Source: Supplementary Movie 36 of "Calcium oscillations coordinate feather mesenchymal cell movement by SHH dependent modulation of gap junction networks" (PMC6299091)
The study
The authors use embryonic chicken dorsal skin, as explants, strips and dissociated cells, to ask how mesenchymal cell movement is coordinated while feather buds elongate, and what calcium, ion channels, gap junctions and Sonic hedgehog (SHH) signalling do in it.

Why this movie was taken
To test in culture whether SHH signalling acts on calcium activity in these cells. Mesenchymal cells from stage H&H 34 chicken skin are cultured without epithelium. Three panels, each a separate field: top left, control (HBSS, a salt solution); top right, N-Shh (SHH N-terminal protein); bottom left, SAG (a chemical SHH agonist). The lower right holds only labels and arrows. Green is the calcium signal, brighter when calcium is higher; the indicator is not named for this movie, but is probably the dye Fluo-4, used elsewhere in the paper. When the treatments were added is not stated. The printed clock runs from 00:00 to 09:44, most likely minutes:seconds, over 300 frames (about 2 s apart). Scale bars 50 µm.

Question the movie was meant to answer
What spontaneous calcium activity do the cells show in each condition, and does it differ between control, N-Shh and SAG?

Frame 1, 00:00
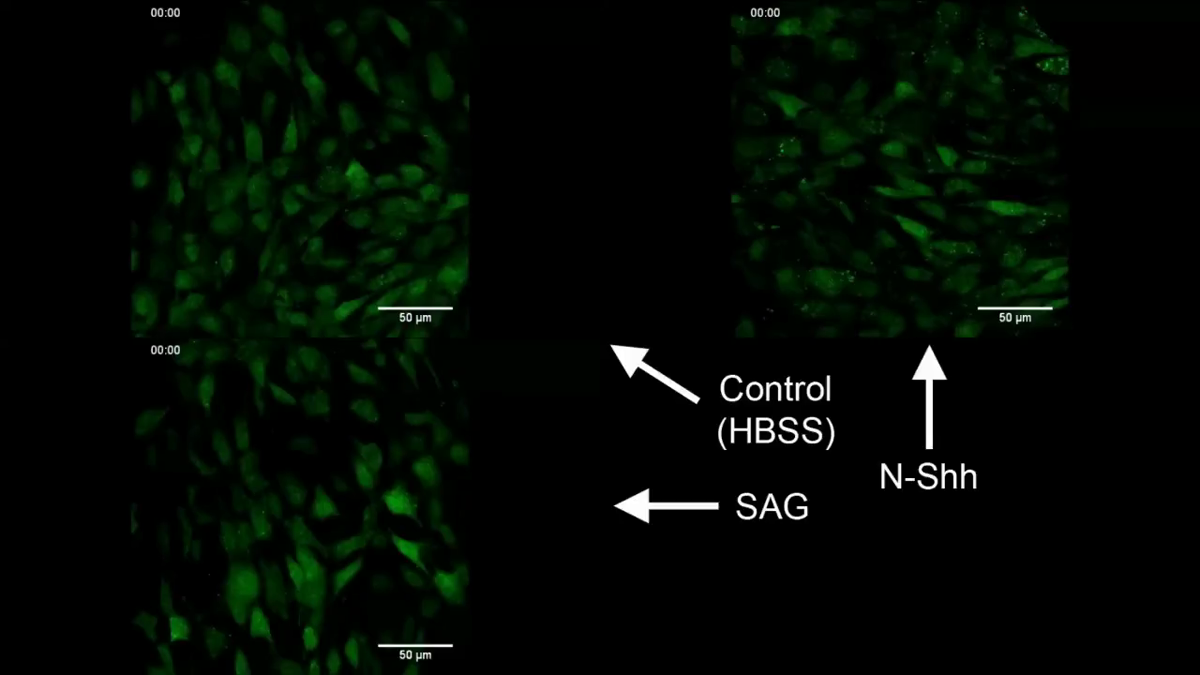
These are dermal mesenchymal cells from embryonic chicken skin, the population that moves together inside an elongating feather bud. In the bud, SHH comes from the overlying epithelium; with that epithelium gone, the cells should have lost their main source, so added N-Shh or SAG can be tested against a low background. N-Shh binds Patched and relieves its inhibition of Smoothened, whereas SAG activates Smoothened directly, so a shared effect would point to Smoothened. Resting cells keep cytosolic calcium very low by pumping it out or into the ER; opening plasma-membrane channels or ER release channels raises it within seconds, and gap junctions can couple neighbours.

At the start, most cells in all three cultures appear to be near rest, with dim, fairly even signal filling spindle-shaped to polygonal bodies that lie close together, many probably touching. A few cells are moderately brighter, including several in the SAG culture, but one frame cannot separate raised calcium from heavier indicator loading or greater cell thickness. The bright specks in some N-Shh cells are probably indicator trapped in vesicles rather than calcium release. Spontaneous activity will have to show itself as individual cells brightening and recovering, so no treatment difference can be read yet.

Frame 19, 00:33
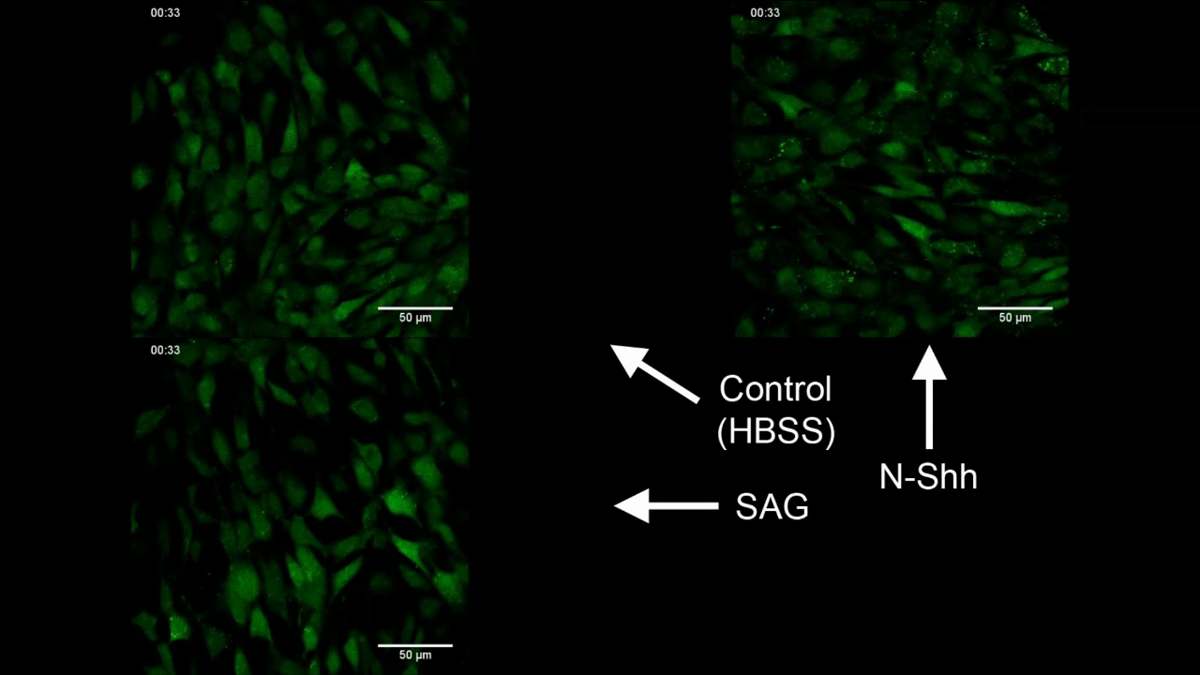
Two cells in the N-Shh culture change their calcium in opposite directions. A small, tapered cell near the middle of the field started among the brighter ones and loses about a third of its signal, most of it in the first 15 to 20 s. Its close neighbours do not fade with it, so bleaching or a focus shift is unlikely. The cell was probably in the tail of a calcium transient whose rise came before recording began, with pumps returning calcium to the ER or out across the membrane. A second small cell, in the upper half of the field, climbs steadily by about 40% and is near its highest at 00:33. All three fields brighten slightly together over this half minute, but not by that much, so this cell is probably admitting or releasing calcium. The two are separated by other cells that stay near their own levels, so nothing indicates calcium passing between them.

The control and SAG cells show no clear transient, and the cells that were brighter at the start, including those in the SAG culture, mostly hold their level. That steadiness favours indicator loading or cell thickness over spiking, though sustained calcium remains possible. The persistent N-Shh specks still fit trapped indicator. Two changing cells cannot establish a treatment effect.

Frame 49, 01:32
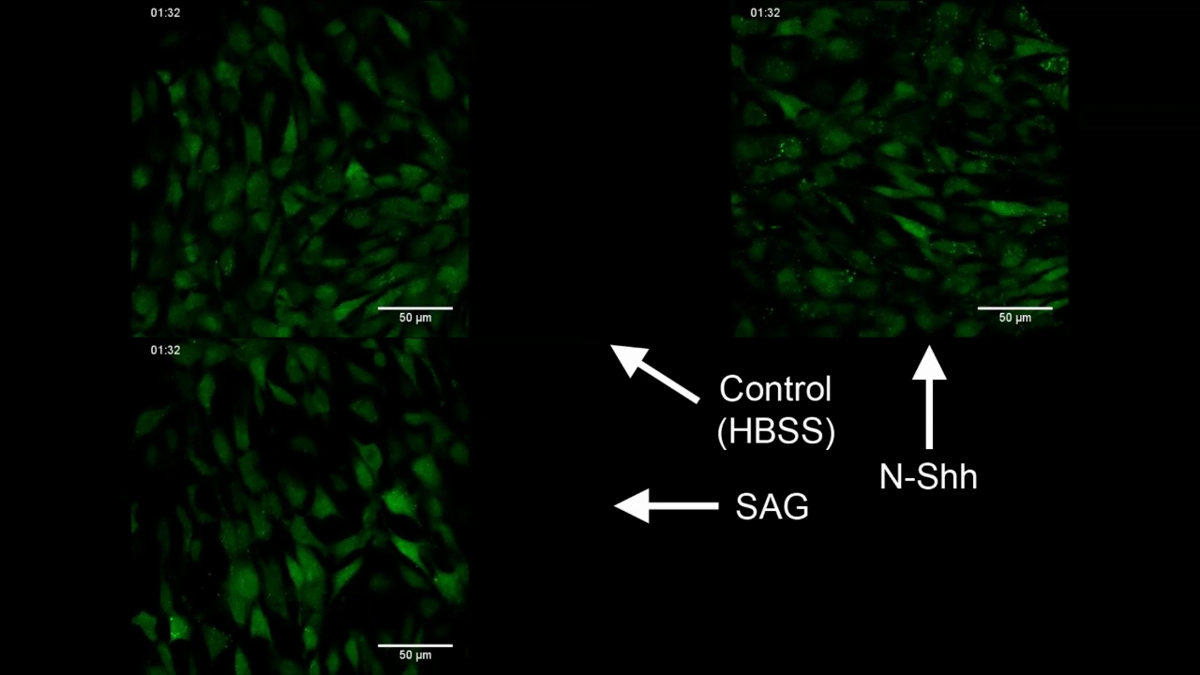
Control cells fire spontaneous calcium transients, so these cells can do so without epithelium or an added SHH agonist. A cell cut off by the lower edge of the control field is at rest at 01:08, bright across its visible body at 01:12, and still about half raised at 01:32. A rise within a few seconds and a slower recovery fit channels opening briefly, after which pumps return calcium to the ER or export it. Whether the calcium came from the ER or from outside cannot be told here. A small spindle-shaped control cell nearly 60 µm away doubles its signal within the same 2 s and recovers sooner, by about 01:35. The cells between them stay near rest, so if the two share a trigger it did not travel as a visible wave, and coincidence is possible.

The N-Shh culture fires as well. A cell at the right edge, end to end with a bright elongated cell, rises from about 00:50 to a peak near 01:04 at more than twice its resting signal, then falls to half by about 01:27. The rise takes over 10 s, slower than in the control cells. The tapered N-Shh cell that faded at the start rises again to about 01:06 and recovers by 01:32, so one cell can fire repeatedly. The small cell in the upper half recovers from its rise. The brightest SAG cells hold their level, again favouring loading or thickness. Activity remains sparse, with no treatment difference yet.

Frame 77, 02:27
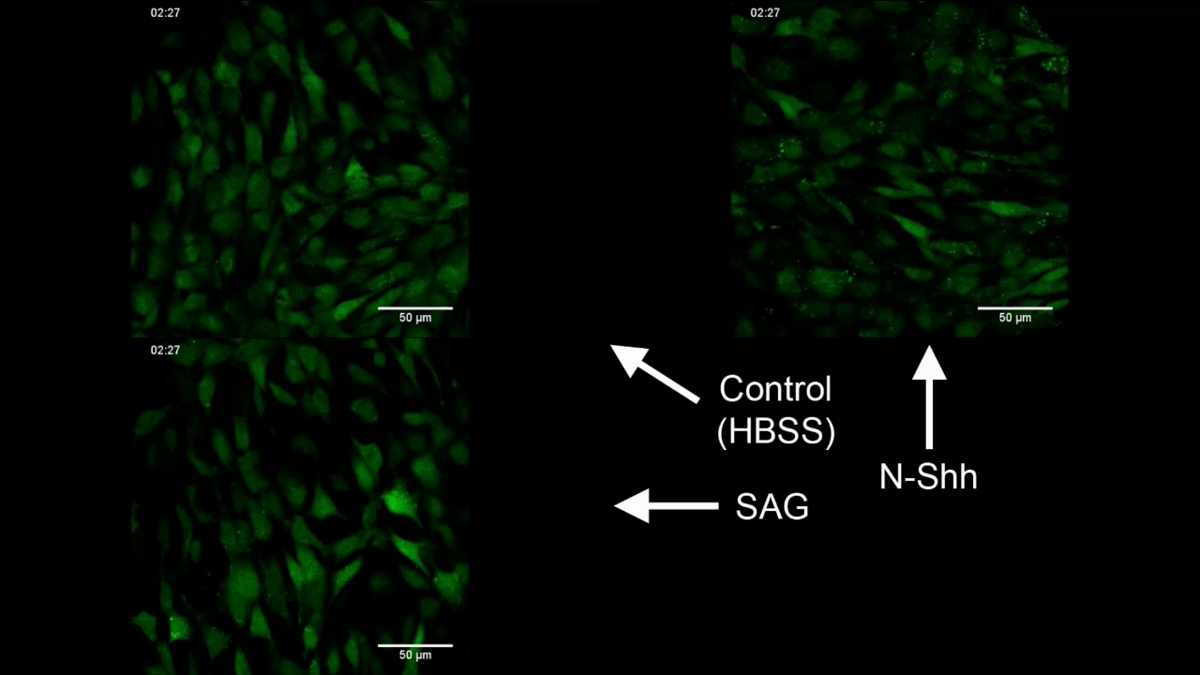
A SAG-treated cell now fires a calcium transient, the first clear one in that culture. This slender cell at the lower edge of the field, running past the scale bar, is inconspicuous at 01:49, begins to brighten just before 02:00 and peaks at about 02:06 at roughly three times its resting signal. At 02:27 it still keeps most of that rise, whereas the control cell at the lower edge had lost half of its rise within about 20 s of its peak. Calcium release or entry therefore probably continues here for longer, or the pumps clear it more slowly. No neighbour visibly follows it, so the event looks confined to one cell.

The brightest SAG cell, right of centre, also brightens modestly by 02:27 while the cells around it hold steady. That suggests a new calcium rise and weakens the earlier reading of its brightness as loading or thickness alone.

The control edge cell completes its recovery by about 02:00, and one dim control cell near the left edge may brighten a little around 02:10. N-Shh cells show no clear new transient. Activity remains sparse, and one clear SAG event cannot establish a Smoothened effect.

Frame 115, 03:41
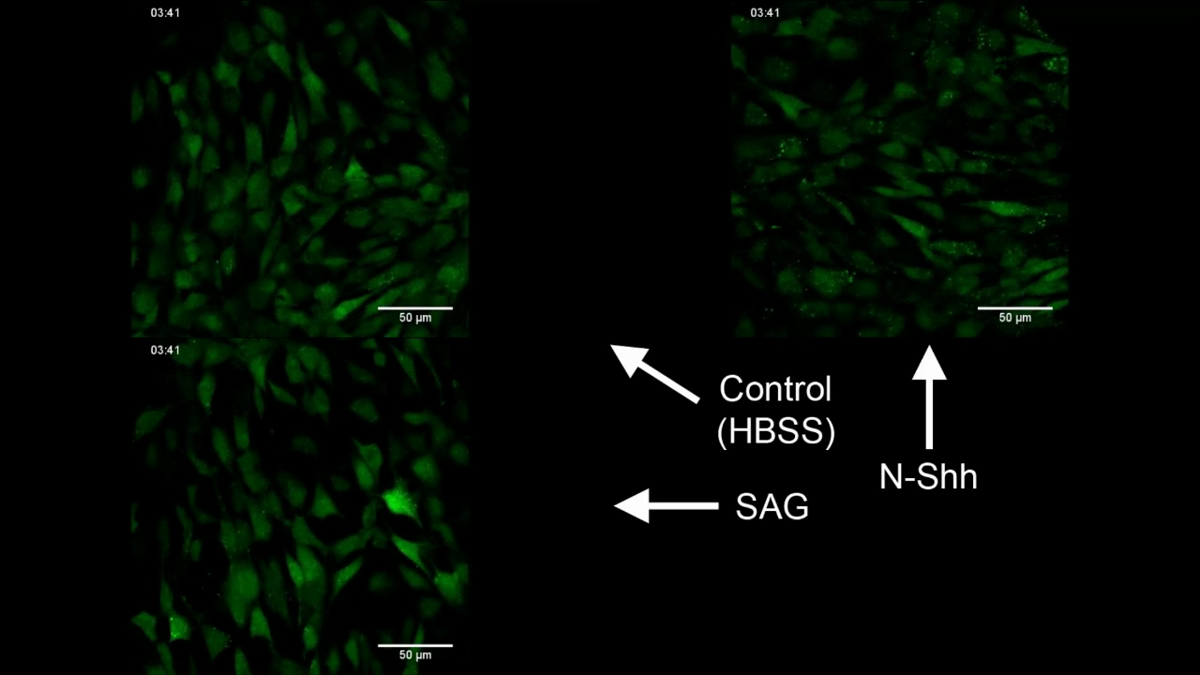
Two SAG-treated cells keep their calcium signal up for longer than any cell so far. The slender cell at the lower edge recovers slowly: about half of its rise remains at 03:00 and about 40% at 03:38, so clearance takes over a minute. The brightest cell, right of centre, does not recover at all. It climbs to about 40% above its earlier level by about 03:00 and is still there at 03:41, while the cells around it stay near their own levels. If this is raised calcium, entry or ER release must be keeping pace with the pumps. Slow rounding or thickening of the cell could add to the signal, and a stressed cell that handles calcium poorly would look similar. Its neighbours do not brighten in turn, so there is still no sign of calcium spreading through gap junctions.

The control cells show no clear new transient. The N-Shh cell at the right edge that fired near 01:04 may rise slightly again around 03:00. Most cells therefore remain near rest, and two slow SAG cells, one of them already the brightest earlier, are not evidence of a culture-wide Smoothened response.

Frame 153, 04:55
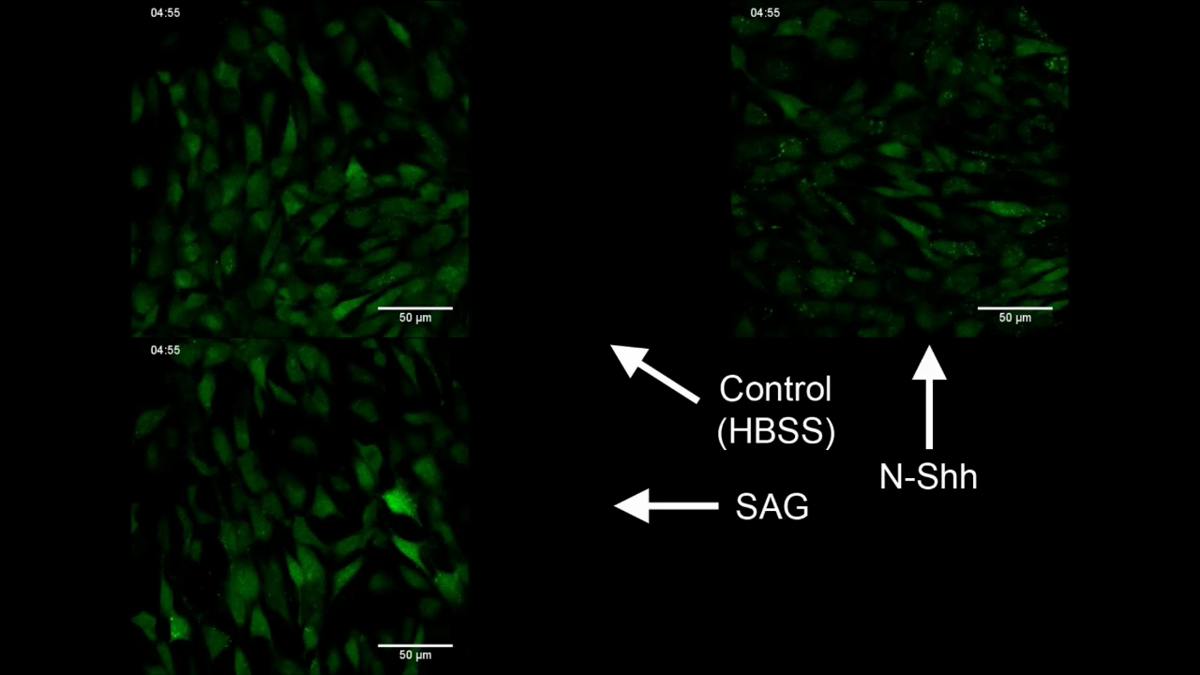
A control cell fires another spontaneous calcium transient. This cell, near the lower middle of the field and to the left of the scale bar, is at its usual level at 04:08, close to its peak by 04:15 and highest at about 04:19. About half of the rise remains some 20 s after the peak and about a fifth at 04:55, a time course like that of the control cell that fired at 01:12. Its round centre brightens most, with a paler surround rising in the same 2 s; this is probably the nucleus seen within one cell's thin cytoplasm, so the surround need not be a second cell. The adjoining cells stay steady.

In the N-Shh culture, a small cell just above the middle of the field brightens by about 65%, rising over some 25 s to a peak near 04:33, and is still somewhat raised at 04:55. Its slower, rounder rise suggests gradual entry or release rather than one abrupt opening. The bright SAG cell holds its level for another minute, so sustained calcium and unusual loading or shape both remain possible. Activity is still sporadic in all three cultures, with no evident SHH effect.

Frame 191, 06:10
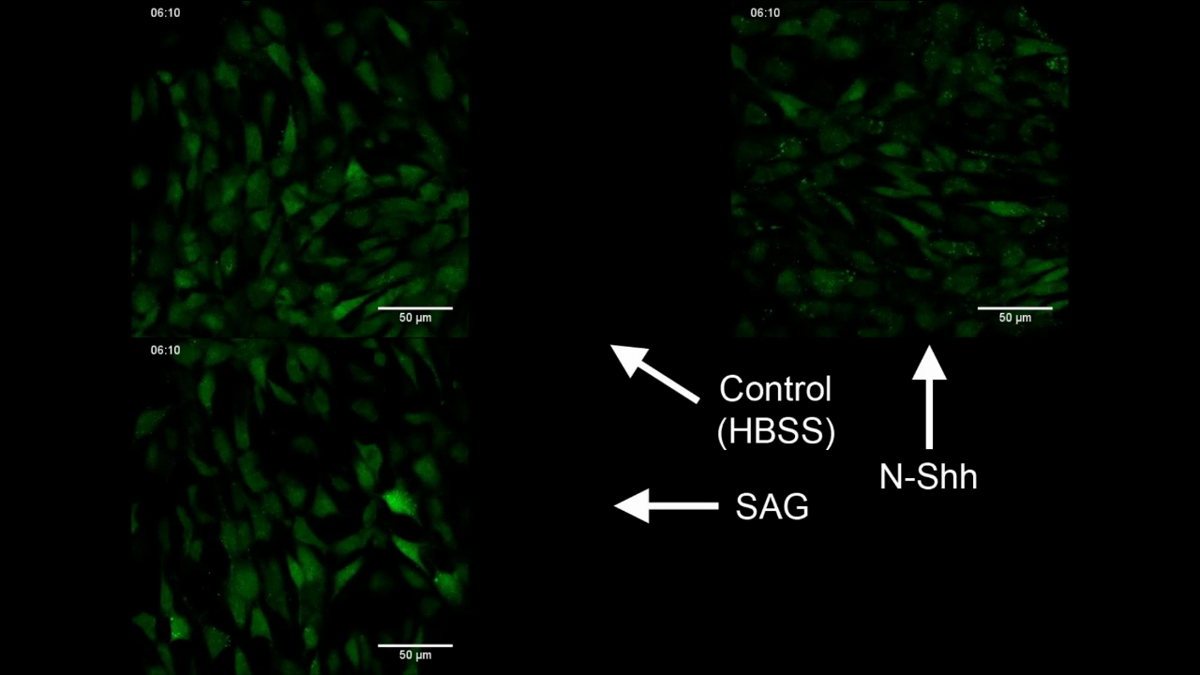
The N-Shh culture now has its busiest minute so far, with three cells firing. The small cell just above the middle of the field nearly recovers by 05:04, then rises a second time to about 05:20 and is back near its resting level by 06:05. It therefore gives two peaks about 50 s apart rather than one long elevation, as a cell would if its stores refill and release again, although repeated entry would look the same.

Farther up and to the left, a small spindle-shaped N-Shh cell rises at about 05:40, more than doubles its signal and is still high at 06:10. A rounded cell about 30 µm from it follows some 15 s later, peaking near 06:03 and already falling by 06:10. The order and closeness would fit a messenger passing through gap junctions or released into the medium, but no cell between them brightens, so two independent transients are equally plausible.

The control cells show no clear new transient. The bright SAG cell stays well above its neighbours for another 75 s without passing a visible rise to them, which fits sustained calcium in an unusual or stressed cell, or heavy indicator loading. Firing here is more evident under N-Shh than in control, but one minute in one field is too little to tie it to SHH signalling.

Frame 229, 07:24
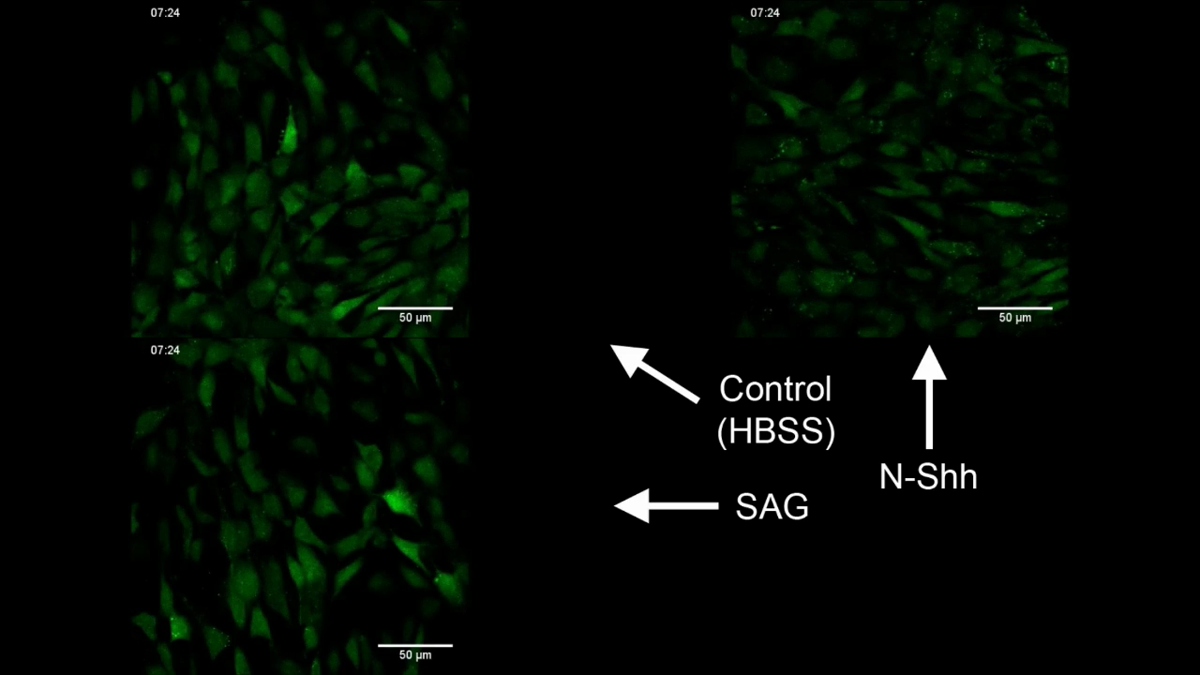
A control cell raises its calcium and holds it up for the best part of a minute, so prolonged elevations do not require an added SHH agonist. This slender, tapered cell above the middle of the field starts to rise at about 06:20, is bright throughout its body by 06:35, and keeps most of the rise at 07:24. A fast rise followed by a plateau suggests rapid channel opening, then continued entry or ER release that nearly balances the pumps. Tiny beads along one side were already there before the rise. They may be vesicles or small membrane blebs, so a stressed cell is possible. Its neighbours stay steady, again giving no sign of gap-junction spread.

An elongated cell toward the upper right of the N-Shh culture fires a clear, brief transient. It brightens along its whole length from 06:50, reaches about two and a half times its resting signal by 06:54, is at half by 07:05 and is near rest by 07:20. The N-Shh spindle cell that rose at about 05:40 is still half raised at 07:24, so it too holds a plateau, while the rounded cell near it had recovered by about 06:30. The SAG cell keeps its plateau. Brief and prolonged events therefore occur with and without N-Shh, and duration alone does not separate the treatments.

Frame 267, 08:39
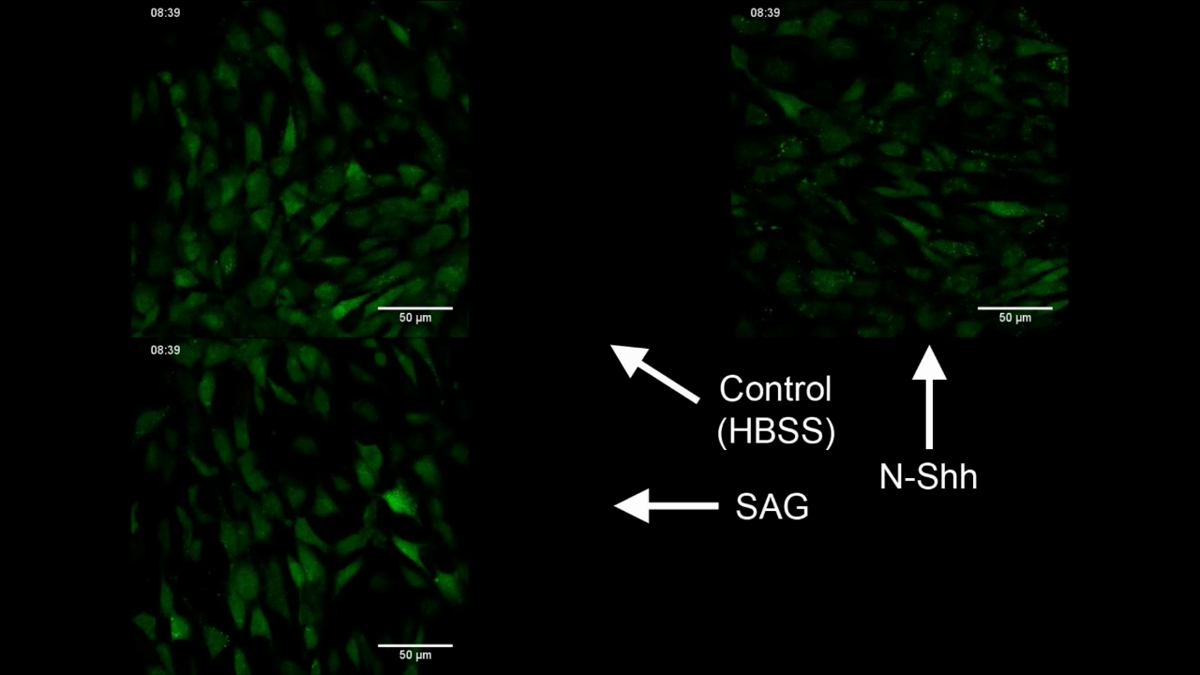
The control cell that raised its calcium around 06:35 now slowly recovers. This tapered cell with beads along one side is still bright at 07:36, falls through 07:50 and 08:02, and is only slightly raised by 08:39. Pumps have apparently overtaken entry or ER release. The recovery argues against irreversible calcium overload in a dying cell. The beads fade too, so they may be blebs sharing its cytosol, though a small focus change could also hide them. Near the upper edge of the control field, an elongated cell brightens modestly at about 08:08, a few seconds after a cell cut off by the edge.

Three N-Shh cells fire in turn. A broad, dim cell in the upper half more than triples its signal between 07:27 and 07:33 and is half recovered by 07:46. A small slender cell toward the right spikes at about 08:00. A second broad cell, nearly 50 µm to the left of the first, rises at 08:12 and is close to rest by 08:39. These cells are dim, yet their relative rises match or exceed those of many brighter cells. The delays could reflect a messenger passing through gap junctions, but no travelling front is visible and the slender cell lies on the other side, so independent transients are at least as plausible.

The SAG cell holds its plateau, and its culture shows no clear new event. N-Shh cells fire at least as often as control cells in this interval.

